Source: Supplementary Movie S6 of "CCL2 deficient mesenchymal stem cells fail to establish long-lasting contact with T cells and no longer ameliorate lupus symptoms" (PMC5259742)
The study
The authors work on mesenchymal stem cells (MSCs) as a treatment for lupus. They film MSCs together with T cells from the spleen of lupus-prone MRL.Fas lpr mice, and test what chemokines made by MSCs, including CCL2, do to T cell migration and to contacts between the two cell types.

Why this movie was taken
It belongs to a pair (S5 and S6) comparing control human bone marrow MSCs with CCL2-knockdown human MSCs. From the order in the text this should be the CCL2-knockdown one, but no label in the frames confirms it, so the control condition cannot be excluded. MSCs were seeded on the left and mouse T cells on the right of a two-chamber culture insert, which was removed before imaging, leaving a gap. Cells are unstained; the image is transmitted light (phase-contrast appearance), single panel, 10x objective. One frame every 2 min for 6 h; the printed clock runs from 0 to 6 h. Scale bar 100 µm.

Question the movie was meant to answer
How do the T cells move and spread over time relative to the human MSCs, and does this depend on MSC-derived CCL2?

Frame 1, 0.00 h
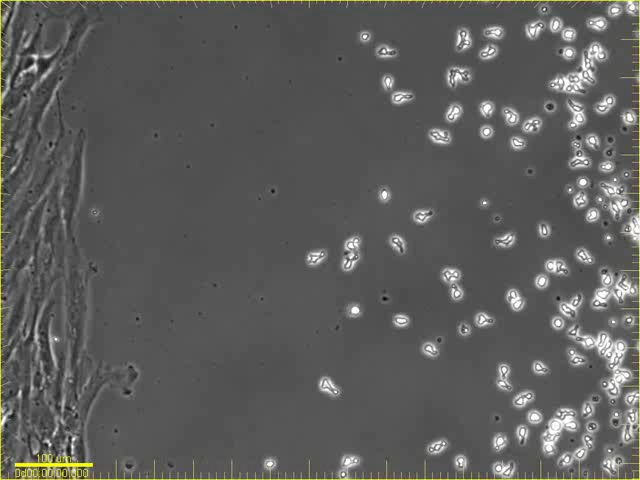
Two populations face each other across a gap: human MSCs, which adhere and crawl slowly, and mouse T cells, which are small, loosely attached and potentially fast. MSCs secrete chemokines, including CCL2. Human MSCs have been reported to attract mouse T cells through CCL2 (PMC7077055), presumably by way of mouse CCR2. T cells carrying that receptor could polarise their actin toward the source, push out a leading edge and drag a contractile tail, the uropod. The experiment asks whether the T cells advance on the MSCs and make contact, and whether losing MSC-derived CCL2 changes this. This is probably the knockdown condition, and one movie cannot separate attraction from random spreading.

At the start, the MSCs form a dense sheet of flat, spindle-shaped cells aligned mostly along their margin, with one extending a broad process into the gap. The T cells remain on their own side, crowded far from the MSCs and thinning toward them. The foremost polarised cells are roughly 300 µm from the sheet and about 240 µm from the tip of that process, with one small round cell slightly ahead; no contact is visible. Many are already elongated or hand-mirror shaped, which suggests activated, motile cells rather than resting round lymphocytes. Others are round, and some touch in pairs or clusters. Their long axes point in varied directions, so there is no obvious shared orientation toward the MSCs yet. The scattered forward cells may have crawled or drifted there when the insert was lifted.

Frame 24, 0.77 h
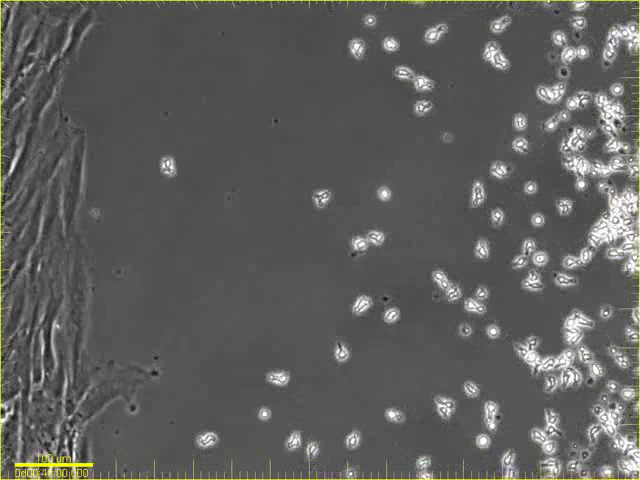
The T cells are crawling actively, but mostly as explorers rather than as an advancing front. They keep changing shape and direction, as expected from repeated actin-driven protrusion and rear contraction, while one round T cell ahead of the crowd stays put as its neighbours scatter. That argues against bulk fluid drift, so crawling is the better explanation for their spread.

One apparent scout covers roughly 200 µm in 46 min (about 5 µm/min) and ends about 100 µm from the MSC margin. Another enters the gap, then turns back, as in a persistent random walk. Most T cells stay on their own side, where denser clusters have formed by 0.77 h, probably through collisions and transient adhesion. No T cell has reached an MSC.

Random movement out of a crowd could produce this pattern; weak attraction cannot be excluded. Meanwhile, the protruding MSC broadens its process into a lamella and pushes its tip forward about 25–30 µm, while the rest of the sheet edge barely moves.

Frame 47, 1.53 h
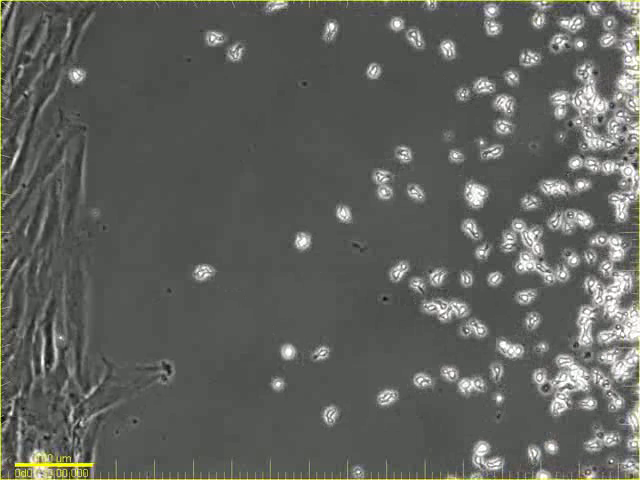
A first T cell has now reached the MSC margin, but the population still shows no collective advance. Followed between frames, the leading scout crawls about 190 µm at roughly 5 µm/min, reaches the edge near 1.40 h, then slows sharply and rounds. This suggests early adhesion or surface sensing, though contact is only apparent at this resolution.

Another forward T cell passes within about 85 µm of the MSC process, heads away, then swings back toward the sheet, while a few others cross the upper gap. Such turning fits a persistent random walk better than strong attraction. Behind them, clusters form and break up within minutes, supporting weak, transient adhesion, and most cells remain on their own side. One once-motile cell becomes a bright sphere and stops by 1.13 h, perhaps for division, detachment or death.

The MSC's broad lamella narrows between concave edges while its tip gains about 15 µm, probably as contractile tension pulls against a few anchored adhesions.

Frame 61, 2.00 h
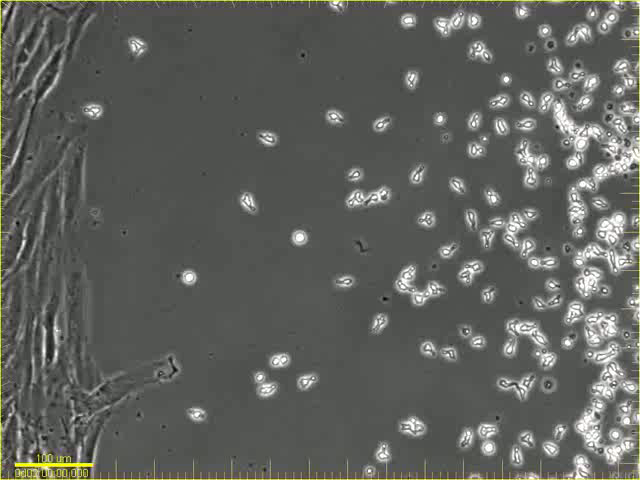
The first T cell to reach the MSCs does not stay. It creeps roughly 35 µm along the margin until about 1.83 h, then repolarises and by 2.00 h has crawled back into open gap. Any adhesion was therefore brief and did not hold the cell.

Other scouts also turn. One comes within roughly 60 µm of the sheet at about 5 µm/min and begins veering away, while its former neighbour reverses and retreats about 70 µm. A third advances about 120 µm from the crowd. The population is slowly diluting into the gap, as random crawling would produce, though a weak bias remains possible.

Two forward T cells round up and stay put, one by about 1.70 h and the other for good by about 1.83 h, after briefly re-elongating. The sphere that stopped earlier has been bilobed since about 1.80 h, so division is plausible, though two touching cells could look alike. Behind them, clusters keep reshuffling. The MSC process narrows while its tip gains only about 10 µm, probably because tension nearly balances protrusion.

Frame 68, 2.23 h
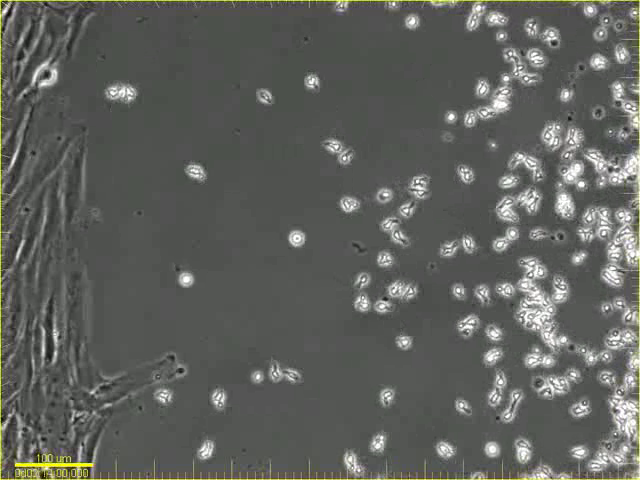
The suspected T-cell division now looks real. The bilobed sphere stretches and by 2.23 h has become two elongated, polarised cells where the one had stopped. Daughters resuming migration fit this better than death or a chance pair, since the two mobile neighbours had already crawled away. Proliferation is common in activated T cells.

Those two neighbours meet near 2.13 h and separate by 2.20 h, a direct example of weak, brief adhesion. Two scouts near the MSC margin also converge, touching from about 2.20 h roughly 50 µm short of the sheet, so for now they engage each other rather than MSCs. One T cell crawls to within about 15 µm of the MSC process without clear contact, and another advances about 80 µm at 5–6 µm/min. The crowd shows no matching advance.

Within the sheet, one MSC rounds up from about 2.13 h, probably entering mitosis, although detachment or death is possible. The MSC process has stalled.

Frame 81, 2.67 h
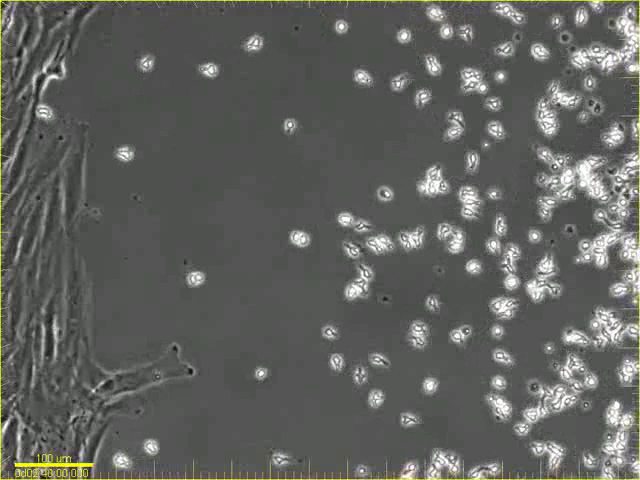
T cells are now touching MSCs more often, but through individual encounters rather than a collective advance. The paired scouts separate by 2.27 h. One crawls about 80 µm into a notch of the MSC sheet, arriving near 2.43–2.47 h and still there in apparent contact at 2.67 h, longer than its encounter with its partner; the other turns back into the gap. Another T cell appears to brush the underside of the MSC process around 2.30–2.37 h, then leaves, so contact does not reliably become adhesion. The crowd behind keeps reshuffling its clusters.

The two long-stationary round T cells each cleave into two lobes, at about 2.37 and 2.43 h. The lobes are still joined at 2.67 h, as in cytokinesis before daughters part.

An MSC divides as well. The rounded cell elongates near 2.40 h, pinches into two round lobes by 2.43 h, and by 2.67 h both have spread back onto the dish as adjoining cell bodies. Rounding, cleavage and re-spreading within about half an hour is how adherent cells pass through mitosis, and makes death very unlikely. The MSC process resumes slow protrusion, gaining about 10–15 µm as its tip forks.

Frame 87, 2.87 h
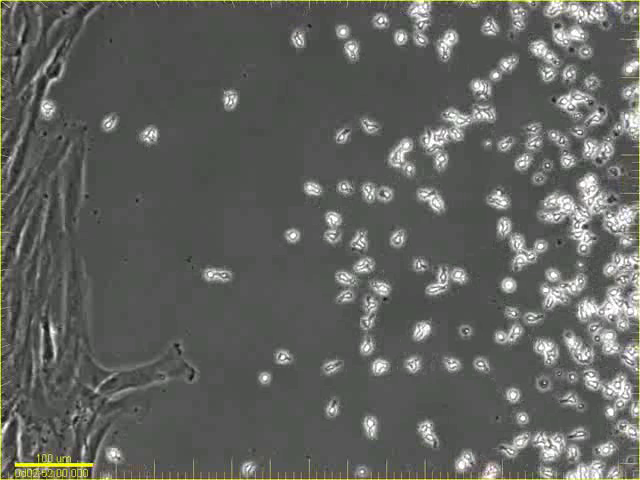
One of the two suspected T-cell divisions is now complete. The bilobed cell nearer the crowd stretches at 2.77 h; by 2.80 h one daughter stays round at the site while the other, already elongated, is about 35 µm away and crawling off. The second elongates to about 35–40 µm, with two distinct lobes still touching at 2.87 h, as in late cytokinesis. A bright sphere within the crowd stays put while neighbours crawl past it, perhaps another mitotic cell.

Contact with MSCs remains selective. The T cell in the sheet's notch has now stayed about 24 min, so adhesion or retention there is plausible, though physical trapping could also hold it. One scout crawls about 90 µm at 7–8 µm/min to within roughly 30 µm of the MSC edge, while two others move away by 40–50 µm and a third turns back toward the crowd. These opposing paths still favour random exploration over strong attraction.

The two daughters of the divided MSC keep flattening side by side, and the MSC process barely advances.

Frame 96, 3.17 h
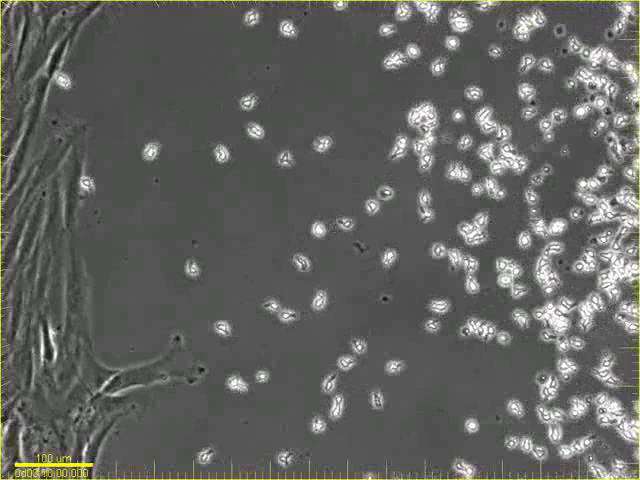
The T cells are spreading further into the gap, and two now appear to be in contact with the MSC sheet at once. The one in the notch does not look trapped. It creeps about 40 µm along the margin and has apparently kept contact for some 40 min, so adhesion-supported crawling on or beside the MSC is more plausible. A second scout arrives near 3.00 h, slides 30–40 µm along the edge by 3.07–3.10 h, then nearly stops, suggesting retention once it touches. Another moves away, then loops back.

The late cytokinesis resolves by 2.90 h. One daughter is already elongated and crawls off at once, while its sister stays round for a few minutes before polarising by about 3.03 h, confirming division. The sphere in the crowd remains round until about 3.13 h and begins to elongate by 3.17 h.

T cells in the MSC-facing half have risen from about 13 to about 22. Division adds little, so migration dominates. Random spreading down a density gradient predicts this, but a weak bias would too. The MSC process extends both forked tips by about 10–15 µm.

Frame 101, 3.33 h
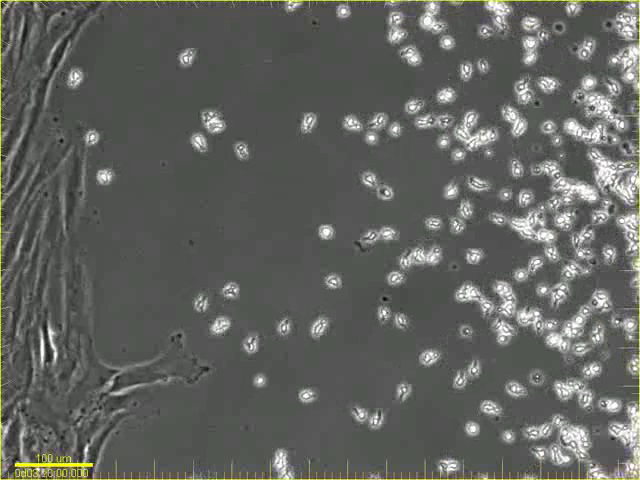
The T cells treat the MSC margin as a surface to crawl along or leave, not as a place to stop. The second arrival, which had nearly halted, resumes and slides about 60 µm along the sheet at roughly 6 µm/min, close to free-crawling speed. Its pause was therefore not lasting retention. The T cell from the notch, in apparent contact for some 45 min, steps about 15 µm into the gap, so even long adhesion looks reversible.

Another scout crawls about 65 µm toward the sheet and ends just short of it. In the upper gap, several others also shift MSC-ward by 30–95 µm, one bursting to about 16 µm/min. This is the most coherent movement so far and could reflect weak local attraction, but a T cell passing within about 10 µm of the MSC process keeps going, and lower scouts veer away. The count in the MSC-facing half stays near 20, so net spreading has paused.

In the crowd, the long-round sphere cleaves into two lobes at about 3.20 h, another T cell in cytokinesis, while clusters around it keep reshuffling. The MSC process barely extends.

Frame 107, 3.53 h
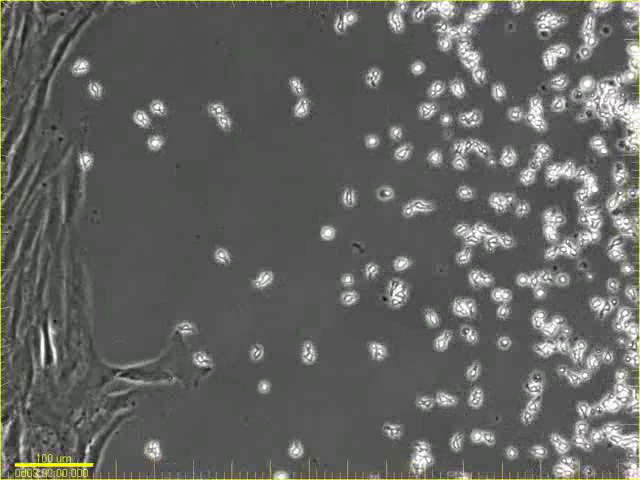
T cells now make clear contact with the protruding MSC, which they had previously passed or only brushed. One crawls about 40 µm to its upper fork and another about 65 µm to its lower fork, reaching the tips around 3.47–3.50 h. Both then slow to a creep, as early adhesion would produce; a few minutes cannot show whether they will stay. Their paths could reflect short-range attraction, but two neighbours move away, one by about 80 µm, so chance encounter remains plausible.

At the sheet, another T cell closes the last 15–20 µm by 3.40 h and remains at the margin, creeping only about 25 µm. In the upper gap, three T cells gather and move some 75 µm MSC-ward together before loosening by 3.50 h, so weak T cell adhesion need not stop migration. Two round cells ahead of the crowd barely move, arguing against bulk flow. About 20 T cells still occupy the MSC-facing half: contacts increase without a population advance.

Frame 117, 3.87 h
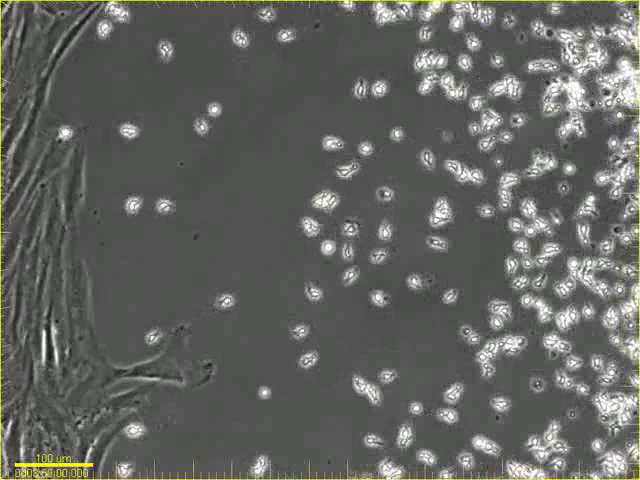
The T cells' contacts with the protruding MSC prove short-lived. The one at the lower fork crawls across to the upper fork by about 3.70 h, leaves, and is some 55–60 µm into the gap by 3.87 h. The other slips off its tip and lingers near the process's concave edge, where contact is unclear. Any adhesion was too weak to hold them.

At the sheet, a third T cell goes the other way. It crawls about 50 µm into the notch, then rounds and stays nearly still from about 3.70 h. Stable adhesion, trapping or impending mitosis could explain the stop.

The three T cells that had migrated together diverge by roughly 35–80 µm, while another crawls about 100 µm toward the sheet at 5 µm/min. Behind them, T cells in mid-gap increase by about a third, to some 20–25, and those in the MSC-facing half rise only slightly. Nearby round cells barely shift, so crawling drives this loosening of the front. Random spreading still suffices. The MSC process has stalled.

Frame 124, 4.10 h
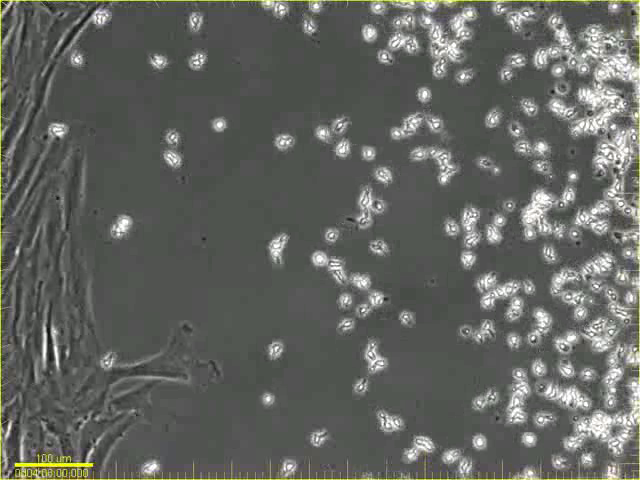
The T cells increasingly use MSC edges as crawling surfaces, without committing to them. The one lingering at the protruding MSC's concave edge is now clearly engaged: it creeps about 65 µm along it to the sheet in 14 min (about 5 µm/min). Contact guidance, with the edge steering its adhesions, is plausible. The rounded T cell in the notch re-elongates and shifts only about 10 µm without dividing, making mitosis unlikely and adhesion or confinement more likely.

Other encounters are between T cells. Two meet at about 3.93–3.97 h, move MSC-ward together, and are still joined at 4.10 h, about 45–50 µm from the sheet. Near the notch, another crawls about 65 µm away from the sheet to meet a cell coming the other way. The T cell that left the MSC process travels nearly 100 µm farther out.

Debris and round cells drift up to 20 µm, too little to explain these paths. About 22–25 T cells occupy the MSC-facing half, so opposing movements nearly balance, with no strong attraction evident.

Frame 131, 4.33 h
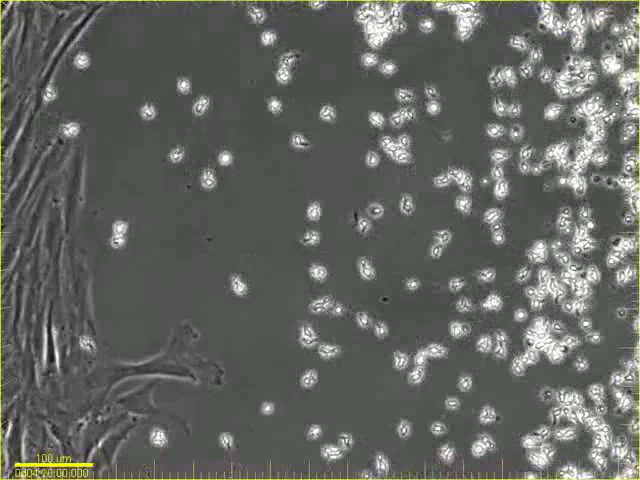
T cells keep using the MSC margin as a reversible crawling surface. The cell in the notch pushes about 25 µm deeper by 4.17 h, then reverses and crawls some 40 µm outward, so its long stay was neither firm adhesion nor trapping. Above it, one T cell reaches the upper edge by about 4.30 h, while another runs roughly 60 µm alongside the margin and ends slightly off it. At the protruding MSC's base, a T cell pauses until about 4.20 h, then creeps 35 µm onto the sheet's rim and now overlaps an MSC, above or below it.

T cell contacts vary in length. Two that meet at about 4.10 h stretch apart by 4.20–4.23 h, a brief adhesion, and one advances about 50 µm MSC-ward. The pair closer to the sheet, joined since about 3.95 h, holds throughout. A lower T cell retreats about 40 µm.

The MSC-facing half now holds about 30 T cells, most of the gain near mid-gap, while numbers beside the MSCs barely rise. Outward dispersal explains this without strong attraction. Behind them, arcs of T cells break up and regather into compact clusters. Below the protruding MSC, a second MSC has begun to push a thin process into the gap.

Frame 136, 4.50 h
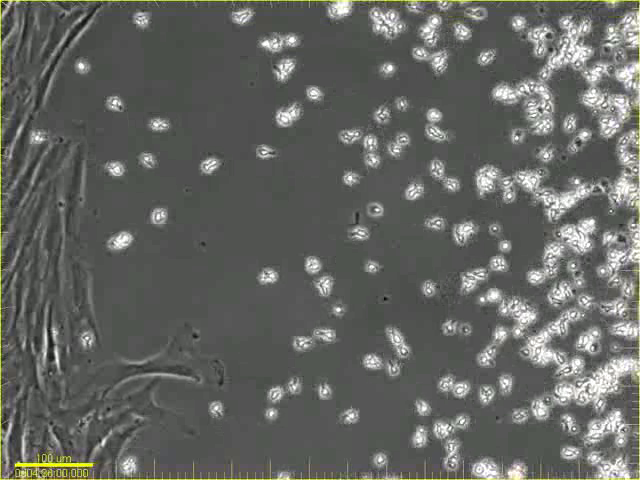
The T cells keep trading places at the MSC margin. The long-resident T cell in the notch re-enters the gap, crawling about 75 µm outward at 7–8 µm/min, while the one at the upper edge slides some 55–60 µm along the sheet into the space it vacates. Adhesion therefore remains reversible, and the notch may simply collect cells guided along the edge.

In the upper gap, six T cells shift MSC-ward by roughly 20–80 µm, and another runs about 100 µm obliquely. A round cell and debris nearby move only up to about 10 µm, so this is crawling. Such coherence again allows weak local attraction, although one T cell lower down retreats about 40 µm. Numbers in the MSC-facing half hold near 28–30, so there is no population advance.

Two T cells about 45 µm from the sheet have stayed joined and nearly still for about half an hour, so adhesion between T cells is not always brief. The one overlapping the MSC rim hardly moves. Another climbs about 40 µm toward the MSC process, which remains stalled. In the crowd, compact clusters loosen into branching chains, consistent with shifting adhesions.

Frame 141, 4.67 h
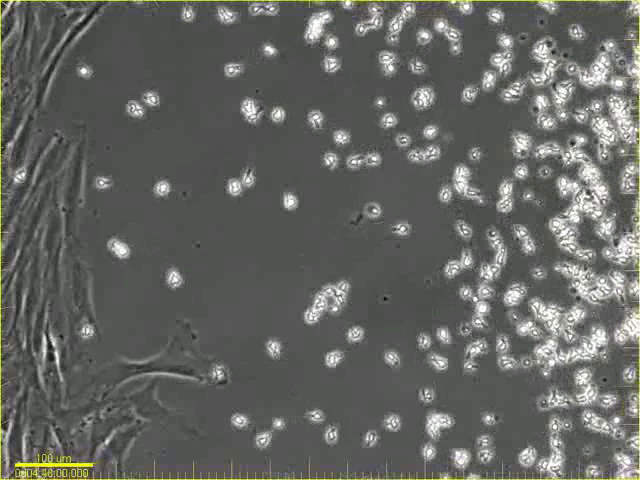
T cells meet one another often in this interval, and these encounters shape the gap's population more than any advance on the MSCs. Midway across, at least four separate T cells converge by about 4.60 h into a compact cluster roughly 70 µm long; one travels some 50 µm away from the MSCs to join it. Collisions followed by adhesion, perhaps through integrins, could explain this, but mutual attraction is possible. Elsewhere the contacts differ in length: two pairs near the sheet touch for only a few minutes and separate by 4.67 h, while the pair about 45 µm from the sheet has now held for some 40 min.

MSC contact also continues. One T cell crawls about 50 µm from the notch further into the sheet at roughly 5 µm/min, overlapping MSCs, above or below them. Another climbs about 45 µm to the stalled MSC process and slows at its tip from about 4.60 h, as early adhesion would produce. Yet a nearby scout runs some 80 µm along the gap at 8 µm/min without approaching the sheet. The MSC-facing half still holds roughly 30 T cells, so random exploration remains sufficient.

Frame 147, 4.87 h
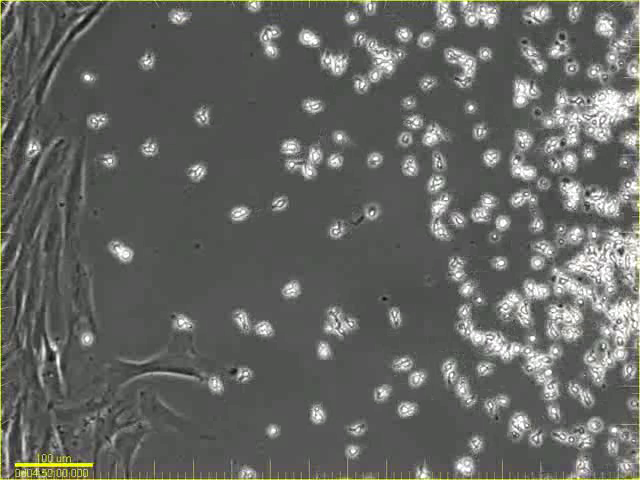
The T cells behind the front are gathering into larger aggregates, a different scale from the brief pairs seen before. From about 4.77 h they converge into streams, and by 4.87 h two dense masses roughly 100 µm across sit at the far edge. Integrin-based T cell adhesion could build these, although entry from outside the view may contribute. In mid-gap the opposite happens: the compact cluster shrinks, and one member crawls about 60 µm MSC-ward.

At the protruding MSC, T cells exchange places. The occupant of the lower tip leaves by about 35 µm as another arrives from below, and a third runs to the upper tip by 4.77 h, then nearly stops. Elsewhere a T cell touches the sheet around 4.73–4.77 h and turns back, while one overlapping the MSCs crawls about 40 µm along their long axis, suggesting contact guidance.

Another scout retreats about 50 µm, and the MSC-facing half still holds about 30 T cells, so contact remains reversible without net advance.

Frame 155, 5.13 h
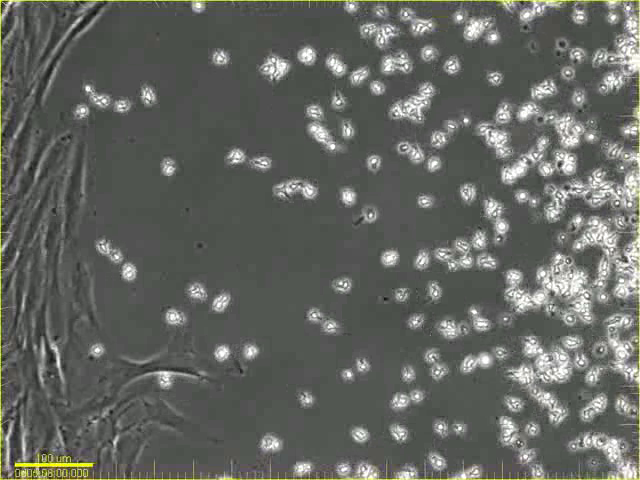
The T cells' large aggregates prove unstable, like their small clusters. Of the two dense masses at the far edge, the upper one has broken into small clumps by 5.13 h; the lower one spreads into streams, and some of its cells regather into a dense clump nearby. Adhesions that crawling repeatedly breaks and remakes would produce this.

Near the MSCs, T cells gather with each other more than they embed in the sheet. The one overlapping the MSCs crawls roughly 80 µm back out, mostly after 5.00 h, while two others run down from above; together with a round cell they form a loose string by 5.13 h. Another travels about 115 µm parallel to the margin at 7 µm/min to join a nearly still pair. That pair, in contact for about an hour, comes apart near 5.03 h; its rounder member elongates by 5.10 h, perhaps entering division.

At the protruding MSC, the lower-tip T cell slides some 65 µm along the concave edge, consistent with contact guidance. The upper-tip one holds for about 20 min, even while a second T cell touches it and leaves. About 30–35 T cells occupy the MSC-facing half, so strong attraction is still not evident.

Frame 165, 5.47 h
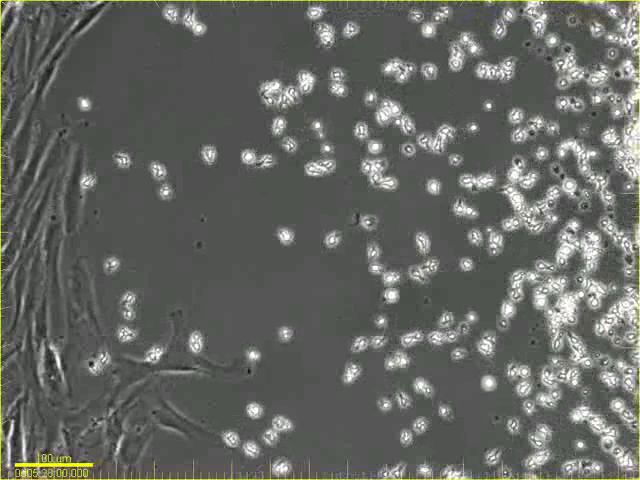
The T cells exchange places around the protruding MSC again, and none clearly stays anchored. The one at its upper tip, now a distinct, thin lateral branch, leaves by 5.27 h after about half an hour of apparent contact, swings some 20 µm clear, then returns to creep along the concave edge from 5.40 h. Another comes from above and settles on the branch's other side. A round T cell beside the leading tip shifts only about 5 µm while loose round cells drift roughly 15 µm, so it may be held there, though contact is unclear. The lower concave-edge T cell crawls about 110 µm to the end of a second MSC's process.

On the sheet's rim, a round T cell has overlapped the MSCs since about 4.20 h, but it drifts like the loose cells, so adhesion is doubtful. Along the sheet, the loose string breaks up; its motile members crawl some 80–100 µm mostly parallel to the margin. Drift contributes little of this.

The round T cell released from the long pair cleaves by 5.17 h and has stretched into two joined daughters by 5.43 h, a further division.

T cells in the MSC-facing half rise slightly, to perhaps 35–40, consistent with continued dispersal.

